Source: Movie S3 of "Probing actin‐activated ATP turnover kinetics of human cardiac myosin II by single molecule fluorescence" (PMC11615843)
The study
The authors develop a single-molecule fluorescence assay in which human cardiac myosin motor fragments are chemically cross-linked to actin filaments on a glass surface and the turnover of fluorescent ATP is recorded. The assay needs filaments immobilized on nitrocellulose-coated coverslips, so several ways of attaching them were compared.

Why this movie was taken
It tests one attachment method. Purified rabbit skeletal muscle actin filaments, labeled with rhodamine-phalloidin (shown in grayscale), were attached through NEM-HMM, a myosin fragment treated with N-ethyl maleimide so that its binding to actin is insensitive to ATP. Bovine serum albumin (BSA, 1 mg/mL), used to block the surface, had been added. There are no cells. Single panel, epifluorescence, 63× objective, 200 ms exposure. Field 122 × 122 µm (512 × 512 pixels, about 0.24 µm per pixel); 5 frames per second, shown at 10× speed. No printed clock or scale bar is apparent.

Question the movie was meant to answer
How do actin filaments attached through NEM-HMM behave on the surface after BSA is added?

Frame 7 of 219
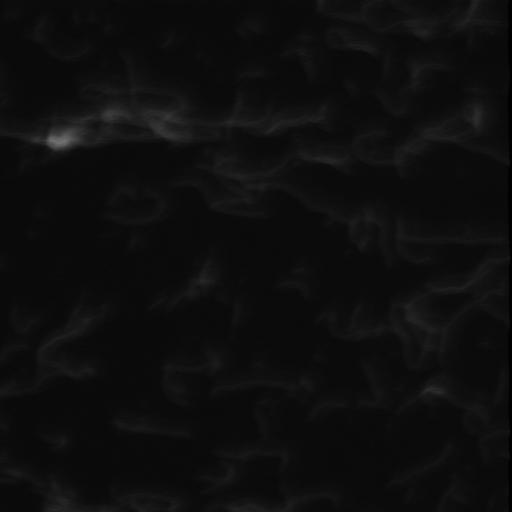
This is a purified two-protein system: actin filaments, made visible and stabilised by rhodamine-phalloidin, held on nitrocellulose by NEM-HMM. Normal HMM lets go of actin when ATP binds to its motor heads; NEM modification makes its heads hold on even with ATP present, so each surface-bound molecule should act as a passive tether. BSA occupies bare nitrocellulose to limit nonspecific sticking, but it cannot substitute for a tether. The test is whether the NEM-HMM contacts are dense and firm enough to keep whole filaments down after blocking, since an ATP-turnover assay needs actin that stays in place.

Actin is already on the surface in this first exposure that shows anything. The earlier exposures are black and the background here is also very dark, so the filaments are probably faint because the excitation light is only just coming on, not because little actin is bound. They appear as softened curves, hooks and loops. Phalloidin-actin has a persistence length of roughly 10–20 µm in other work (17 µm in values collected in PMC11786770), so gentle bending is expected thermally. The softness is shared across the whole field, so poor focus is the simplest explanation, and it cannot be read as loose attachment. The brightest patch and the long strands trailing from it are probably overlapping or bundled filaments. One exposure cannot separate fixed bends from motion.

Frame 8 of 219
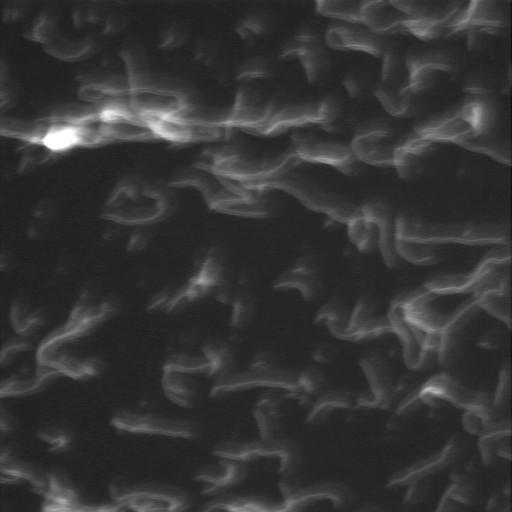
The actin population did not measurably change: the same filaments, hooks and loops lie in the same places. The brightening is field-wide, background included, so it reflects the excitation light reaching full strength rather than new actin binding.

The clearer signal still does not test how firmly NEM-HMM holds single filaments. Some stretches look narrow while others spread into broad, fan-like smears, which could suggest tethered points with swinging actin between them. But the smears lean the same way across the field, on filaments of every shape, whereas thermally swinging segments should spread in directions set by each filament's own axis. Focus or an optical aberration is therefore the more likely cause, and filament mobility cannot yet be judged. Several hooks turn within only a few micrometres, costly bends for phalloidin-actin, so tethers or crossing filaments probably help hold them. Whether they hold over time remains to be shown.

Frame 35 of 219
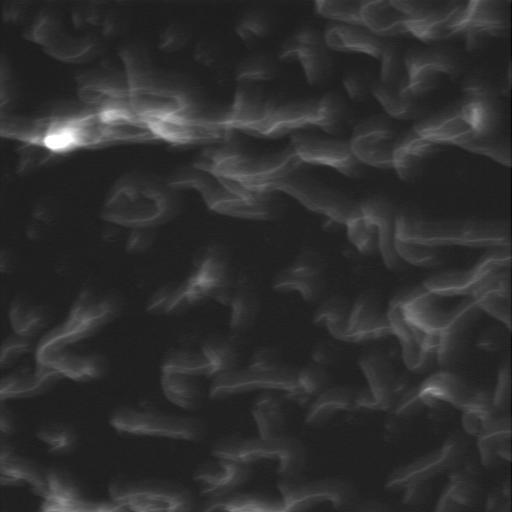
The actin filaments stay held in place over this interval, about 5 s if every recorded frame is shown. The focus drifts away and largely returns, so the temporary blurring and fading is not detachment. As sharpness recovers, the same ends, crossings and hooks reappear in place, including a loop-like outline about 15 µm across with a sharp inward kink, which may be more than one filament joined by blur. Free phalloidin-actin would drift away, and an unpinned tight bend should relax or fluctuate visibly within seconds. The filaments therefore probably have several NEM-HMM contacts each, though some direct sticking to nitrocellulose could contribute.

The fan-like smears keep their shapes, lean mostly the same way and widen as focus is lost, which supports focus and optical aberration over swinging segments. Submicrometre wobble could still be hidden, but no large-scale mobility or loss of actin is visible with BSA present.

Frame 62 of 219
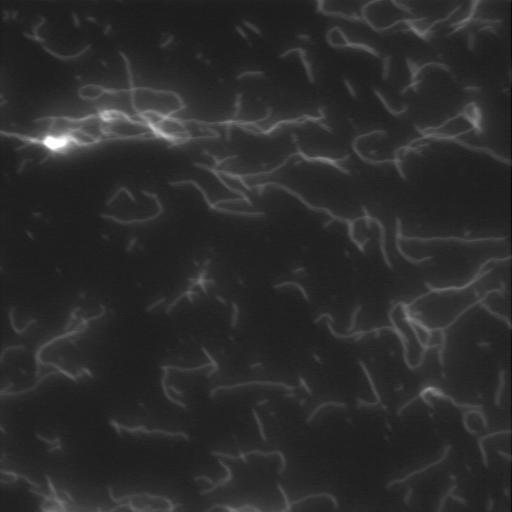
The actin stays immobilised right to its ends. With focus now good, filaments appear as narrow, crisp lines within each 200 ms exposure, and they keep the same bends and tips for the last 4–5 s (if every recorded frame is shown). That supports the focus explanation for the earlier smears and limits any remaining wobble to roughly the optical resolution, a few tenths of a micrometre.

The short fragments, only about 3 µm long, are the strictest test. One held by a single flexible tether should pivot, yet none of those that can be followed is lost and each keeps its orientation, so each probably has at least two contacts, implying NEM-HMM spacing of no more than a micrometre or two. Direct adsorption to nitrocellulose remains possible.

The loop-like outline resolves into a bent short filament beside a separate open curve, so there is no closed ring here. The slight dimming is gradual and field-wide, as bleaching would give, since no filaments are visibly lost.

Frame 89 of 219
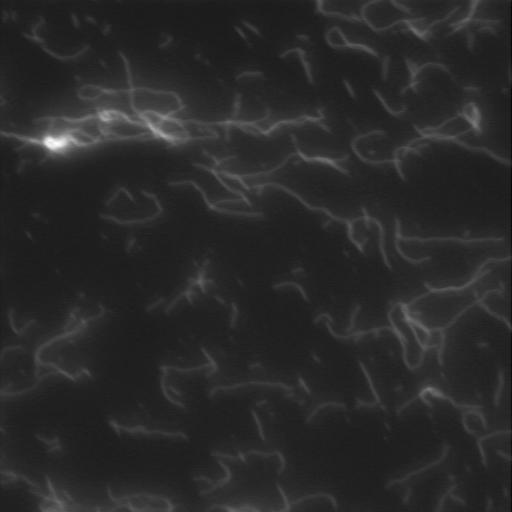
The actin remains locked to the surface: over roughly another 5 s (if every recorded frame is shown), filaments keep their tips, crossings and tight hooks, and the short fragments I can follow neither leave nor pivot. The bends are therefore probably shapes trapped as the filaments landed, with contacts preventing them from relaxing toward straighter curves. Filament ends do not visibly shorten and no breaks appear, as expected for phalloidin-stabilised actin.

The signal declines gradually across filaments and the dense bundle while their geometry is preserved, which fits rhodamine bleaching better than loss of actin, with slight defocus softening some fragments.

I should qualify my tether-spacing estimate: weakly held fragments may have been lost before recording, so the survivors could overstate the average NEM-HMM density. Stability here also cannot separate NEM-HMM binding from direct adsorption, or show what BSA changed without a before-BSA comparison.

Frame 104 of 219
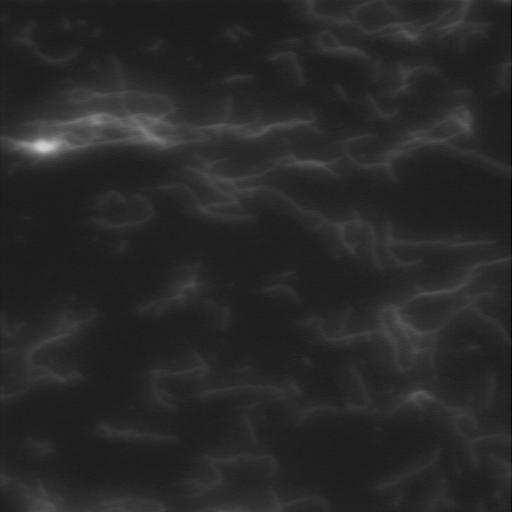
The actin network is still held as one fixed pattern, and nothing here shows filaments gliding or detaching. For most of the interval, tips, crossings and short fragments stay in place. Then, within about 0.6 s (if every recorded frame is shown), the whole population shifts together by roughly 2.5 µm and blurs. Long strands, the bundle and the open curve move by similar amounts in the same direction, whatever their orientation. Active motors would instead drive each filament along its own axis, and flow would move loose ends more than held ones. The coverslip or stage therefore probably moved, carrying the tethered actin with it.

Small fragments fade in the current frame, but defocus and image smear could hide them, so detachment cannot be judged until focus returns. Before the shift, the total light from the field kept falling at the same slow rate as in the preceding interval. Focus alone would spread light rather than remove it, so rhodamine bleaching still accounts for the gradual dimming, with defocus adding to the loss of contrast.

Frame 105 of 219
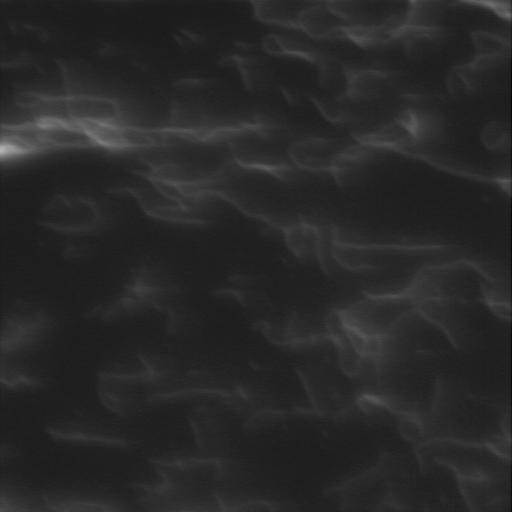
The actin stays anchored while the surface carrying it is moved: long strands, the open curve and recognisable short fragments all travel about 12 µm in the same direction, keeping their bends and spacing. If every recorded frame is shown, that is 0.2 s, or roughly 60 µm/s. Skeletal myosin glides actin at only several µm/s in other work, and would drive each filament along its own axis. This is therefore almost certainly the stage or coverslip moving, continuing the shift that began just before.

Filaments coming into view behind the moving pattern were probably already attached outside the field, and the dense bundle is being carried out of view ahead of it, so neither is binding or loss. Several fragments I could not judge earlier are still present, which weakens the case for detachment. The move is not a strong pull on the tethers, because the fluid probably travels with the chamber. It does bring new surface into view, so uniformity of attachment can now be checked.

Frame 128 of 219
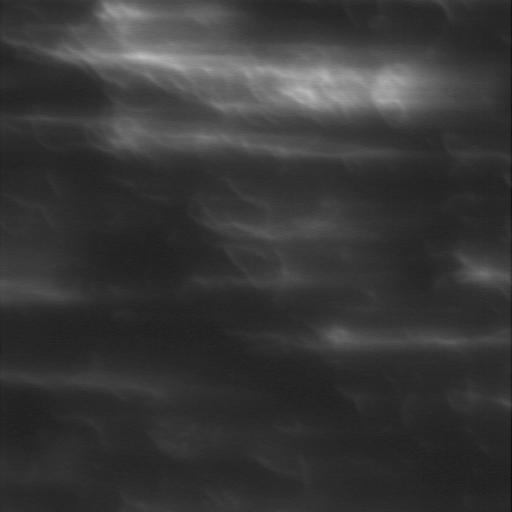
The actin stays attached and keeps its shape while the observer moves to fresh surface, so the immobilisation is not peculiar to the first area. When the stage pauses, filaments and short fragments snap back into crisp lines. This supports my reading that defocus, not detachment, made fragments fade earlier. Two further moves each carry recognisable structures almost 90 µm. In the strip of surface seen before and after each one, every short fragment that can be matched is still there. A nearly closed ring, roughly 6 µm across, survives the first, and a broad hook and a straight filament survive the second with shape and orientation intact. That second move is nearly complete within one frame interval, roughly 400 µm/s if every recorded frame is shown. Even if fluid lagged behind the chamber, I estimate the drag on a 3 µm filament at only a few piconewtons. Phalloidin-actin held at a single point should straighten or pivot, so these filaments probably have several contacts each.

Attachment is secure but coverage is uneven: sparse filaments lie beside dense tangles, which probably clumped in solution or caught one another while landing. The current broad streaks are a third stage move during the exposure, not filaments sliding or fraying. NEM-HMM tethering and direct adsorption remain indistinguishable here.

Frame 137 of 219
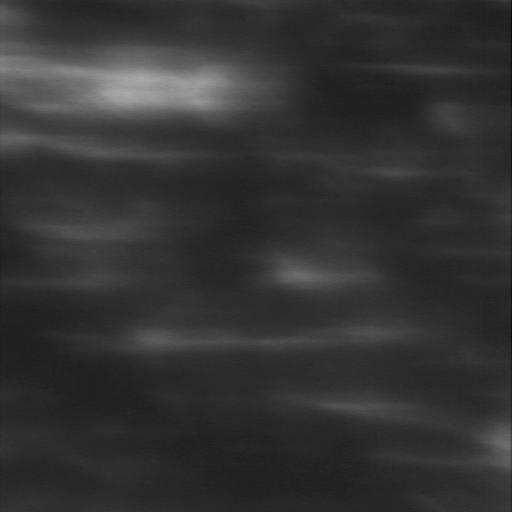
The actin holds still again after the third long stage move. Filaments and fragments that were already in view before the move reappear with the same bends and angles. Once the stage stops, single filaments, short fragments and even the tangle's loops and protruding ends keep their shapes for about 1.2 s (if every recorded frame is shown). The separate fragments are the better evidence for surface attachment, because filaments within the tangle may be held by one another. A few small fuzzy patches beside crisp neighbours could be poorly held fragments wobbling, or fragments slightly above focus.

The sharp view refines my clumping explanation. Several long strands lie nearly parallel, one running about 65 µm, longer than most single filaments, so they are probably overlapping filaments drawn into line by flow during loading or washing and then trapped. NEM-HMM's two heads might also link neighbouring filaments.

The current streaks are another stage move: the tangle's edge and two bright clusters all shift about 40–45 µm in the same direction, so the actin is being carried, not gliding or detaching.

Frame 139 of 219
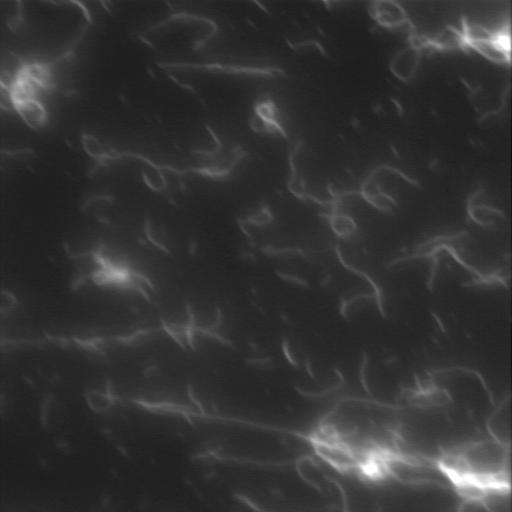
The actin is still tethered after this fourth long stage move. Filaments near the edge of the previous view reappear with the same bends, and the compact cluster and the small knotted loop kept their relative position as they were carried to where they now rest. In the first exposure after the stage stops, even free-looking ends and many fragments are sharp, with no sign of ends lagging or recoiling. One sharp frame cannot exclude slower movement.

Rings and loops about 5–7 µm across recur here. With the persistence length given earlier, closing an isolated filament into a 6 µm ring costs roughly 10–20 times thermal energy, so surface contacts or crossings with other filaments must keep these shapes from springing open.

Purified actin has no branching factor here, so the forks and star-like spurs along the strands are probably overlaps, perhaps bridged by two-headed NEM-HMM. Structures longer than about 12 µm again lie mostly along one axis, whereas short fragments point in many directions. That fits flow drawing mainly long strands into line, with short pieces free to land at any angle. Dense clusters beside sparse fragments confirm uneven coverage.

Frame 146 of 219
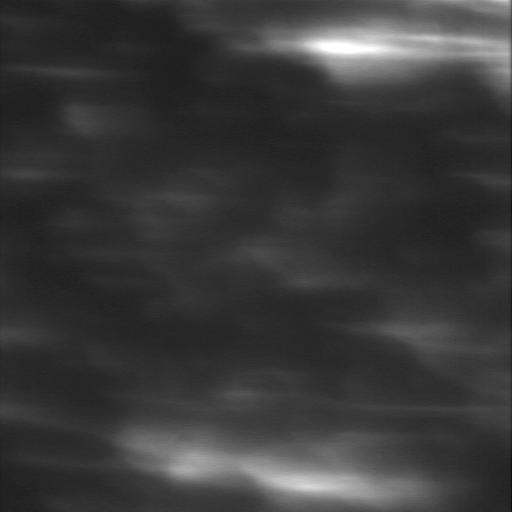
The actin on this patch stays pinned, which goes some way to answering the doubt left by a single sharp exposure. For about 0.6 s (if every recorded frame is shown), loops, forks, protruding ends and short fragments keep their positions and shapes. By my estimate, an unattached end 3 µm long should wander about 0.7 µm within a few tenths of a second, so the still ends are probably tethered close to their tips. The pause is weaker evidence for the large loops, since long filaments relax more slowly, over seconds.

The filaments then soften together and shift slightly, and a fifth long stage move carries the actin about 45 µm so far. Both bright clusters, the small knot and the long strands smear in the same direction whatever their own axes, and the shift roughly doubles between the last exposures, to about 115 µm/s. That is chamber movement, not gliding. Detachment cannot be judged while the image is smeared.

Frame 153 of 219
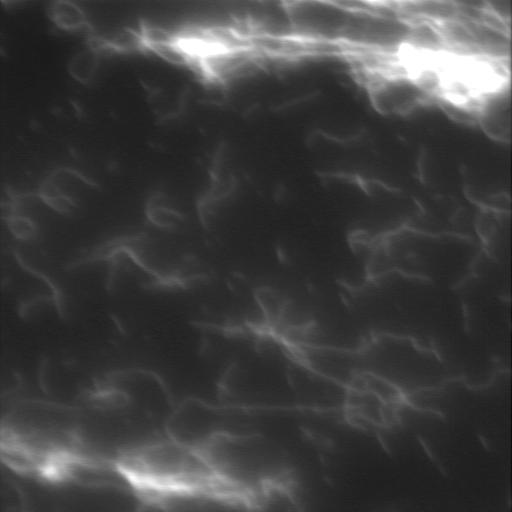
The actin is still anchored after the move, which settles the question the smeared exposures left open. The small knot, the S-shaped filament, the hooks and the short fragments seen before the move all reappear about 55 µm away with the same bends and angles, and none that can be matched is missing. A star-like overlap and a cage-like ring have come fully into view with them. All hold still for about 0.8 s (if every recorded frame is shown). By my estimate, a free or singly tethered 3 µm filament would turn by roughly tens of degrees in that time, yet the fragments keep their angles to within a few degrees, which favours at least two contacts each.

A further stage move then carries everything about 21 µm in one direction. A lone bright fragment and the S-shaped filament travel the same distance as the bundles, so they were not gliding or released. Slight softening in the current exposure probably reflects settling or focus.

The massive clump, about 25 µm across and already partly visible at the edge, is now in view. It probably formed before attachment, through entanglement or NEM-HMM cross-linking, so coverage remains patchy although the hold is firm.

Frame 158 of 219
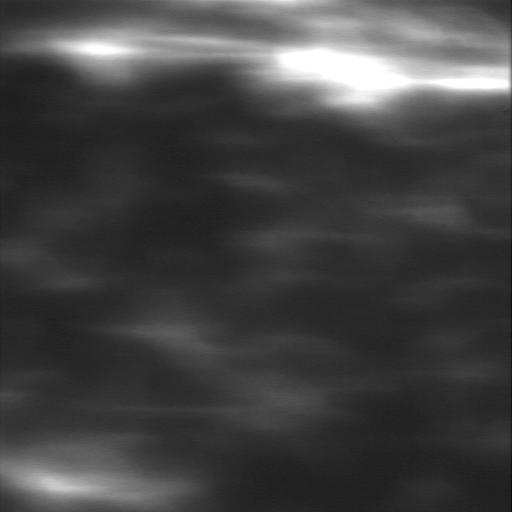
The actin remains anchored through the pause. Single filaments sharpen just after the previous frame, supporting the idea that its slight softness was settling or focus rather than loose attachment. For about 0.6 s (if every recorded frame is shown), the star-like overlap, the open hooks, the loops at the clump's edge and the separate short fragments keep their shapes and angles. They creep together by only 1–2 µm, including filaments lying across the direction of travel, so this is probably drift of the chamber rather than gliding.

A faster stage move then carries the actin the same way, about 17 µm between the last two exposures, or roughly 85 µm/s. The star and the dense bundles travel almost equal distances, as expected if they ride on one surface. More dense actin enters beside the clump, most likely attached beforehand. Thin filaments nearly vanish because motion spreads their light, so their fading is not evidence of detachment.

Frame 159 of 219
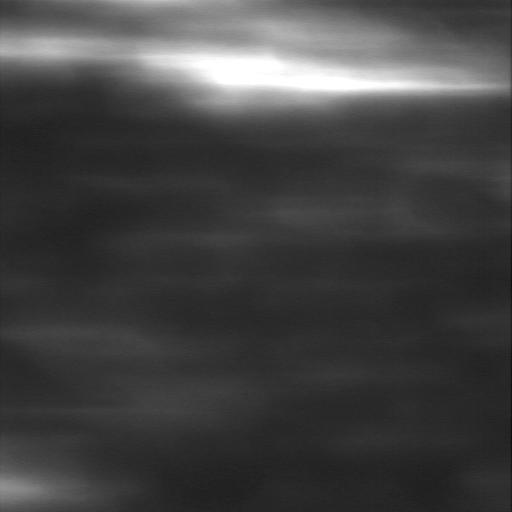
The actin is still being carried by the same stage move, so this interval adds little about attachment itself. The clump and the fainter filament streaks beside it shift together by roughly 25–30 µm in the direction they were already travelling. That is about 125–150 µm/s if every recorded frame is shown, faster than in the exposure before and far beyond myosin-driven gliding. Filaments keep their spacing across the direction of travel, as expected if all ride on one surface.

Thin filaments fade further because each one's light is spread along the path during the 200 ms exposure, while the broad, dense clump stays bright, so their fading says nothing about release. Even if the fluid did not follow the chamber, I estimate drag on a 3 µm filament at this speed at only about a piconewton, below the several piconewtons usually needed to break a rigor-like actomyosin bond quickly. The move is therefore unlikely to strip tethered actin, but only a sharp frame afterwards can confirm that.

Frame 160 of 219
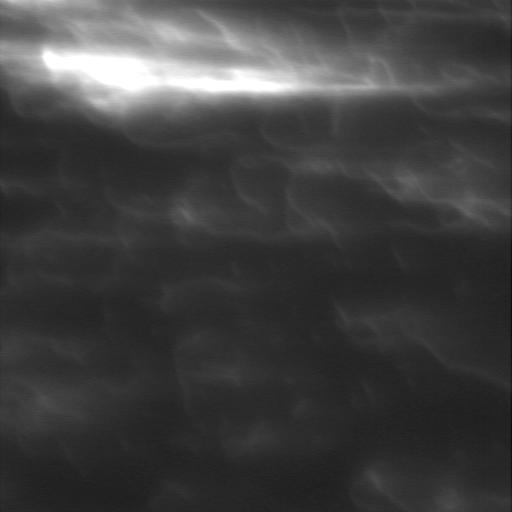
The actin is still on the surface as the stage move slows, probably stopping partway through this exposure. Curved single filaments and a long bent strand below the clump now show recognisable outlines, laid over horizontal streaks from earlier in the same exposure. The clump has shifted another 20–30 µm in the same direction, and its abrupt leading edge with a long trailing streak fits braking rather than actin being pulled out of it.

This supports the view that thin filaments had faded because motion spread their light. Several filaments lie across the direction of travel with their bends intact; loosely held ones might have been swept into line with any fluid lagging behind the chamber, so these are probably held at several points. The evidence is weaker than a before-and-after match, because few individual filaments can be traced through the smear. Residual blur, probably including defocus, leaves the short fragments unresolved, so small losses cannot be ruled out.

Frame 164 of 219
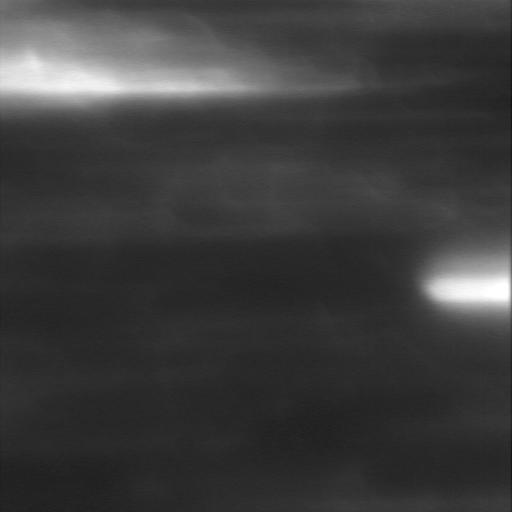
The actin is still pinned after the fast stage move. Once the chamber stops, the blurred outlines below the clump sharpen into curved filaments, and short fragments that could not be resolved before are crisp. The move covered about 85 µm, so only a strip of the earlier surface remains in view. Within that strip, filaments and short fragments can be matched one by one to their shapes before the move, and none is clearly missing. For about 0.4 s (if every recorded frame is shown), the ring about 6 µm across, the tangle beside it and the isolated fragments keep their shapes and angles, apart from a shared drift of about 1 µm or less and slight softening. Many fragments lie steeply across the direction of travel, so the move has not swept them into line. That fits my estimate that drag is too weak to strip tethered actin, although losses among fragments that entered during the smear cannot be judged.

A new stage move then begins during the current exposure, and thin filaments vanish into streaks. The very bright body entering is probably another dense actin aggregate, already attached and drawn out by motion, which again points to patchy coverage.

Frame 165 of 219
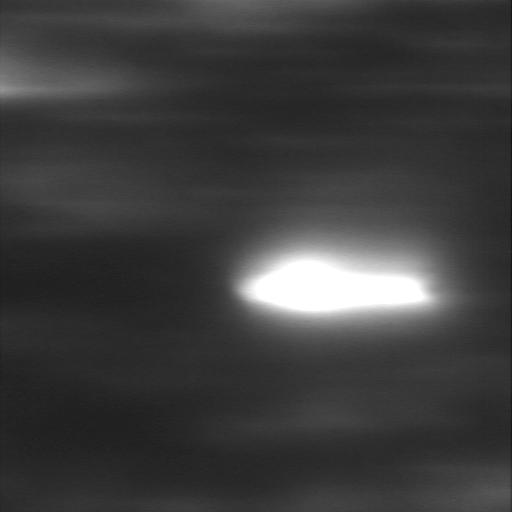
The actin is still being carried by the chamber, faster than in the last few moves, so this interval cannot show whether individual filaments hold. The very bright body's leading edge shifts about 45 µm and the large clump's trailing edge moves off the same way. That is roughly 225 µm/s if every recorded frame is shown, which rules out myosin-driven gliding. It is not the fastest move, because an earlier one passed almost 90 µm in about one frame interval without visibly disturbing the filaments that could be matched across it.

The bright body is now wholly in view as a streak about 46 µm long, close to the distance travelled, so the object itself is probably much more compact. Its broader leading part may mark slowing late in the exposure or simply its own shape. It is probably a dense actin aggregate, but saturation hides any filaments, so rhodamine-phalloidin precipitate or debris remains possible.

Thin filaments are smeared beyond recognition. Scaling my earlier drag estimate gives about 2–3 pN on a 3 µm filament if the fluid did not follow the chamber, less than in that earlier move, so the actin would be expected to hold.

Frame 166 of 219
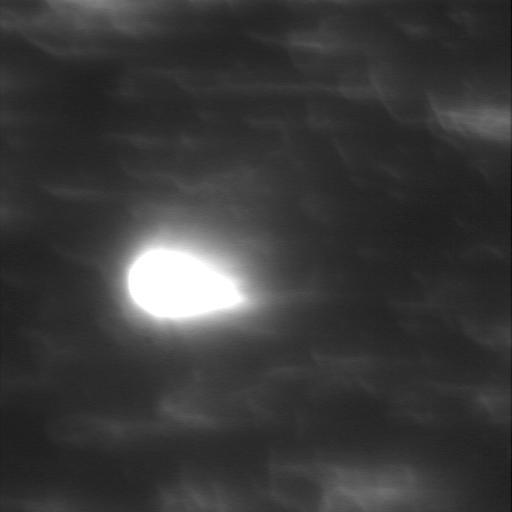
The actin is still riding on the surface as the chamber brakes, and outlines of attached filaments are beginning to reappear. The bright body's leading edge advances only about 28 µm, or roughly 140 µm/s on average if every recorded frame is shown. Its streak shortens from about 46 to 30 µm, with a rounded head and tapering tail. It therefore probably spent much of this exposure near its present position, which supports late slowing as the reason its leading part looked broader before.

The body itself is probably compact, under about 20 µm across, and glare may exaggerate even that. Saturation still leaves dense actin and precipitate equally possible.

Faint filament-like outlines, many oblique to the direction of travel, now overlie horizontal streaks. At least some actin therefore remains and has not been swept into line, but smear and probable defocus still hide short fragments. A sharp view is needed before attachment can be judged.

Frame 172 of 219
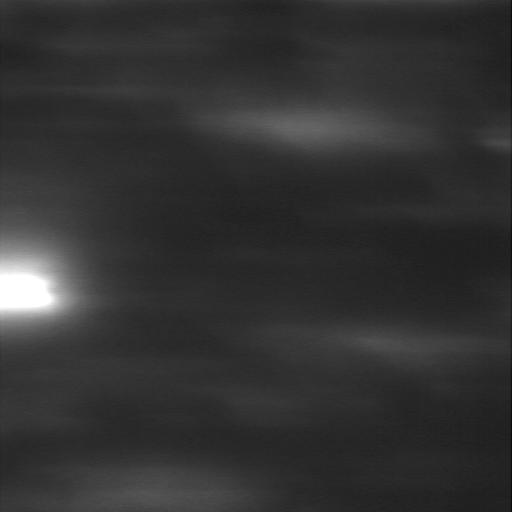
The actin is still pinned after the fast stage move. Once the chamber stops, hooks, forked overlaps and many short fragments, mostly oblique or steep to the direction of travel, appear and keep their shapes and angles for about 0.6 s (if every recorded frame is shown). Neither the move nor any lagging fluid has combed them into line. This move went too far for the sharp views on either side of it to share recognisable surface, so unlike after the earlier moves fragments cannot be matched before and after, and a few losses remain possible.

The bright body is a compact, roughly round mass with thin, curved filaments projecting from its rim. That favours a dense actin aggregate over plain precipitate, although actin could also be stuck to debris. Its saturated area is about 18 µm wide, and glare may add to that.

A new stage move then carries the body mostly out of view. Two dense patches, one on each side of its path, shift together by about 37 µm between the last exposures, roughly 185 µm/s, so the actin is being transported, not gliding or detaching.

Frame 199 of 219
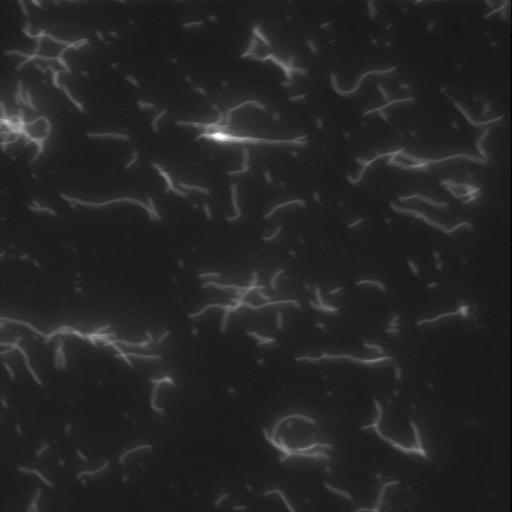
The actin is still pinned after further stage moves, and this longer pause fills a gap. Patterns seen before each move reappear unchanged. In the last one, the open ring about 10 µm across, the triangular overlap and the other structures beside them travel about 41 µm together, then come back about 5 µm before resting, so the stage reversed and the actin followed it. They then stay put for about 3.4 s (if every recorded frame is shown). Their initial softness was focus, because every filament sharpens in place.

The brief pauses on earlier patches were weak evidence for large bends. Here hooks and wavy strands hold for seconds while becoming clearer. By my estimate, a free 10 µm phalloidin-actin filament would relax within roughly a second, so contacts or crossings must be holding these shapes. Even fragments only 1–2 µm long keep their positions over the last 0.8 s, although they are too small to judge pivoting.

Several strands over 20 µm lie roughly parallel while short fragments point every way, which again fits loading flow aligning mainly long filaments. NEM-HMM and direct adsorption remain indistinguishable.

